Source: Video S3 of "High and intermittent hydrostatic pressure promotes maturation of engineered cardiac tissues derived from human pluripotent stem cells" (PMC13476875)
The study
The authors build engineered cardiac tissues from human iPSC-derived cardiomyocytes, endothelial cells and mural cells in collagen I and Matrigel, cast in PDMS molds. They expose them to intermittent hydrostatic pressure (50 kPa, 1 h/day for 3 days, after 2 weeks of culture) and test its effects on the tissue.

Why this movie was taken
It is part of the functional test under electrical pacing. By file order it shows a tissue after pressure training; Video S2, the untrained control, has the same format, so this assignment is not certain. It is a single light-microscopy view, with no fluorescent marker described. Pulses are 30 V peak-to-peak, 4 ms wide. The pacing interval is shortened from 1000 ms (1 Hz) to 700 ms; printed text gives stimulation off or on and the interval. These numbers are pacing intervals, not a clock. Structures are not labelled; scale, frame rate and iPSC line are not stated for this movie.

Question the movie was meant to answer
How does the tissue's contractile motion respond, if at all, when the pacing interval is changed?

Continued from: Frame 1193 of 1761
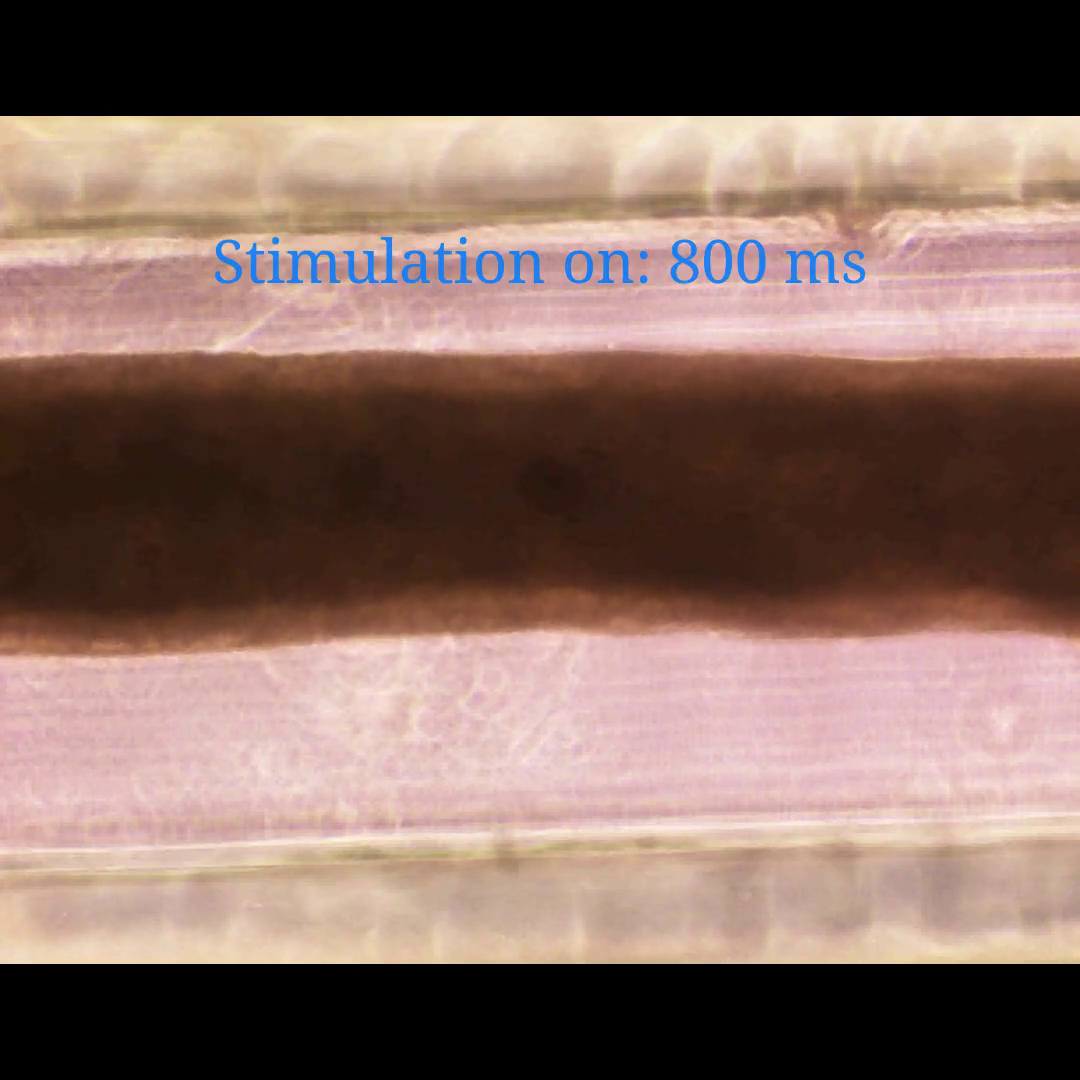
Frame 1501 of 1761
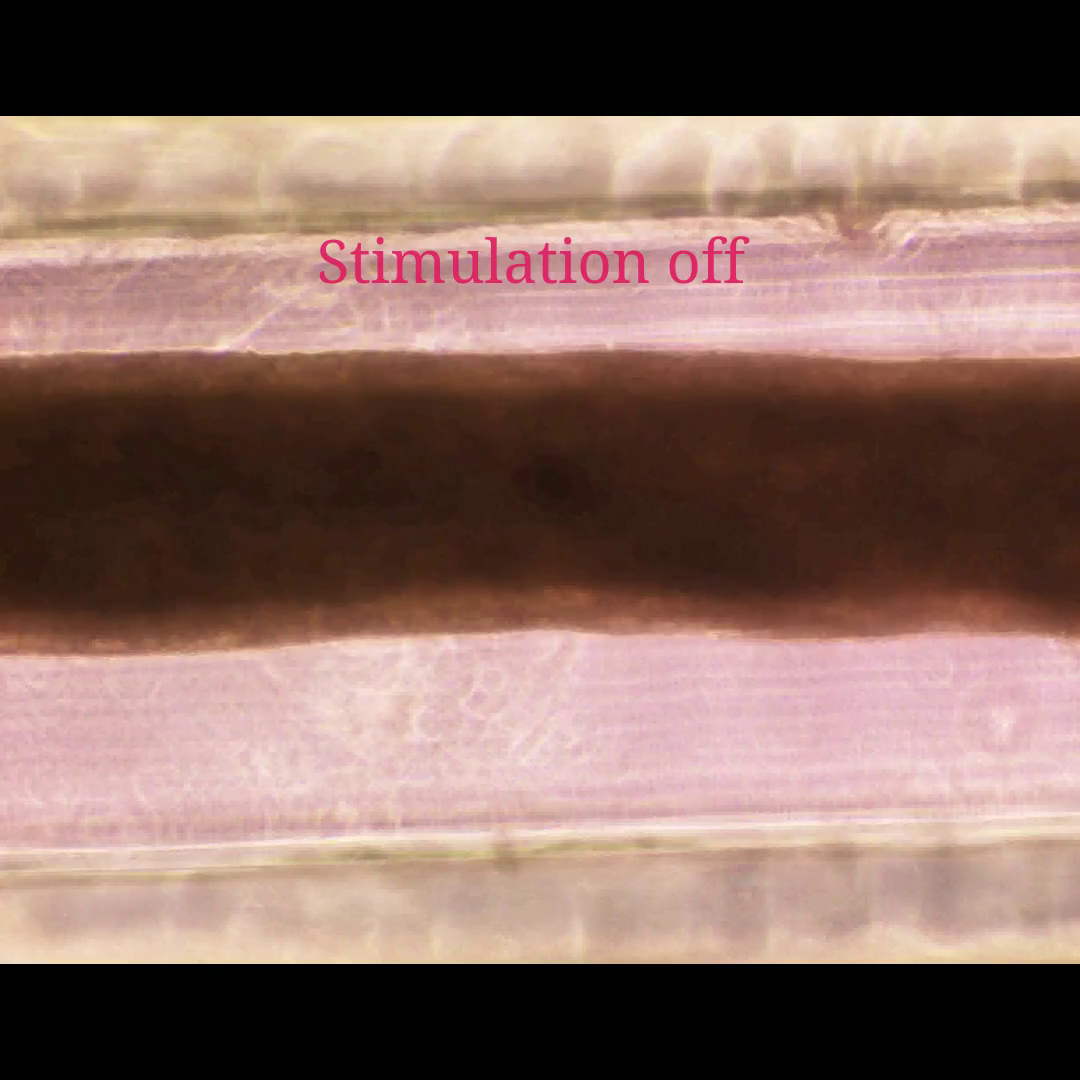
The cardiomyocytes are at rest between beats of their own, with stimulation off again. Before this, the 800 ms train continued at 24 frames per beat until about frame 1399, with strokes as large as at slower pacing. The fast rhythm stopped some 40 frames before the caption changed. The next contraction came 65 frames after the last paced one and showed the large lengthwise slide of a spontaneous beat; the cord has been still since it recoiled.

In the present pause both margins keep their places against the trough floor, and width is unchanged. Low calcium and detached cross-bridges probably account for this. The resting line has crept toward the contracting side by about 15% of a stroke since the first frames. The creep is gradual and persists through pauses, so it may be slow settling or a small rise in resting tension rather than beats running together.

After each of three trains the first gap, 65–70 frames, is longer than the one interval measured before pacing, about 51. This resembles overdrive suppression, which in heart tissue has been attributed to hyperpolarisation by the sodium–potassium pump [PMC4332283]. With only one baseline interval, irregular automaticity remains possible. The switch between slow unpaced and fast paced rhythms supports capture.

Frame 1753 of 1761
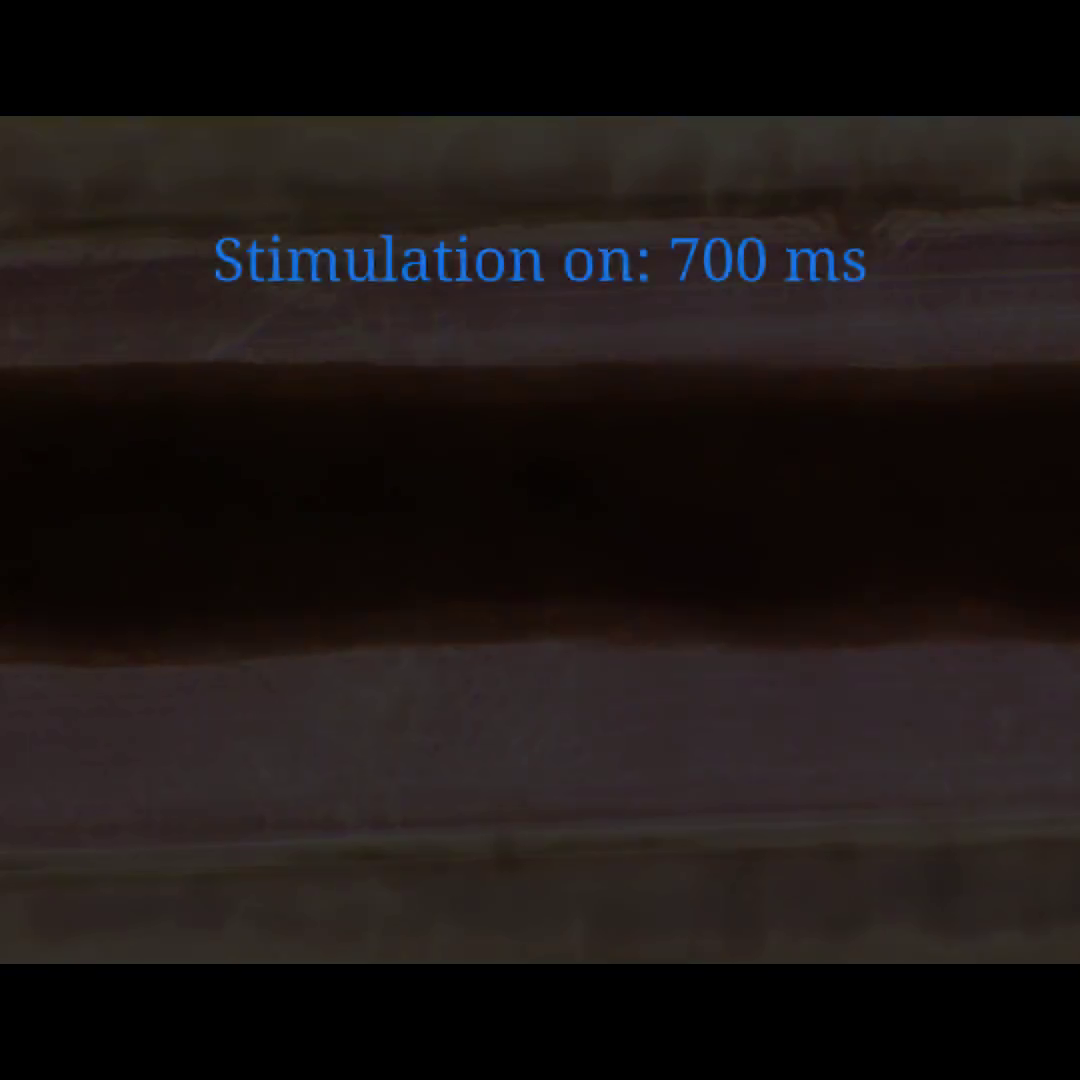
The cardiomyocytes follow 700 ms pacing, beating every 21 frames from about frame 1541 until the fade. Spacings of 30, 27, 24 and 21 frames match the ratio of the four pacing intervals, which makes capture the only simple reading, although pulses are unmarked.

The train was preceded by a closely coupled pair. One beat rose near frame 1506 and a second about 15 frames later, when the cord had recoiled only about halfway; the second peaked lower. Both had the small lengthwise slide of paced beats while the caption still read off, so they were probably evoked as the stimulator started. The cells could be re-excited that early, but probably with incomplete recovery of calcium release.

During the steady train the stroke is as large as at slower pacing and shows no visible alternation. The dimming is a video fade, but the margins remain traceable; the current frame is near peak. Recoil is slightly short of the preceding pause, by about 7% of a stroke, and rest takes about a third of each cycle, against half at 1000 ms. Diastolic reserve is therefore shrinking while repolarisation and calcium removal still keep pace. Whether pressure training supports this requires the untrained control.

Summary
The cord's cardiomyocytes beat as one coupled mechanical unit, with their own slow rhythm and a faster one under pacing. Contraction pulls the cord sideways by about 3% of its width; elastic recoil and, presumably, calcium removal return it. The slight shift at frame 29 began a full spontaneous beat, peaking near frame 34; the next came 51 frames later.

From about frame 157 beats recur every 30 frames (1000 ms pacing). After 65- and 55-frame gaps they recur every 27 frames to about 955 (900 ms). After two slow beats near 1027 and 1084 they recur every 24 frames to about 1399 (800 ms). A slow beat near 1462 and a closely coupled pair near 1513 and 1522 precede the 21-frame rhythm that lasts to the fade (700 ms). The resting line creeps by about 15% of a stroke over the movie, without marked contracture.

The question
The tissue's beat interval follows the pacing interval: 30, 27, 24 and 21 frames scale with 1000, 900, 800 and 700 ms, whatever the frame rate, and the rhythm slows after each train. Stroke size is maintained, with a mean at 700 ms about 3% above that at 1000 ms. That rise cannot be separated from slow change, since unpaced strokes grew as well.

In the companion movie of the same format, Video S2 (untrained control), beats follow the same intervals, but the stroke falls by about 29% from 1000 to 700 ms, partly because the cord no longer recoils fully. Following the pacing is therefore not special to this tissue; keeping its stroke is. This fits the assignment to a trained tissue, but one tissue each cannot prove a training effect. Sideways displacement is not force, and 700 ms is the fastest interval tested.

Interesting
1. Spontaneous beats slide the tissue along the cord one way and then back, whereas paced beats mostly lose this slide. Activation probably sweeps in from one end when spontaneous and is nearly simultaneous in the field. A few beats bordering the first three trains slide in reverse order, perhaps from switching the stimulator. Fairly sure of the pattern, unsure of the cause. Test: optical mapping of voltage with pulse timing recorded.

2. The first gap after each completed train (65–70 frames) exceeds the one clean interval before pacing (51). This resembles overdrive suppression, attributed elsewhere to the sodium–potassium pump [PMC4332283]. Low to moderate confidence, from one baseline interval. Test: longer baselines, varied train length, and low-dose ouabain.

3. Rest shrinks from about half the cycle at 1000 ms to a third at 700 ms, and recoil falls short of the preceding pause by about 7% of a stroke. Relaxation may be nearing its limit. Moderate confidence. Test: force and calcium imaging at shorter intervals, with SERCA perturbed.

4. Fast beating stops before the stimulation caption ends at 900 and 800 ms but outlasts it at 1000 ms. Loose captioning is likeliest; late loss of capture is possible.

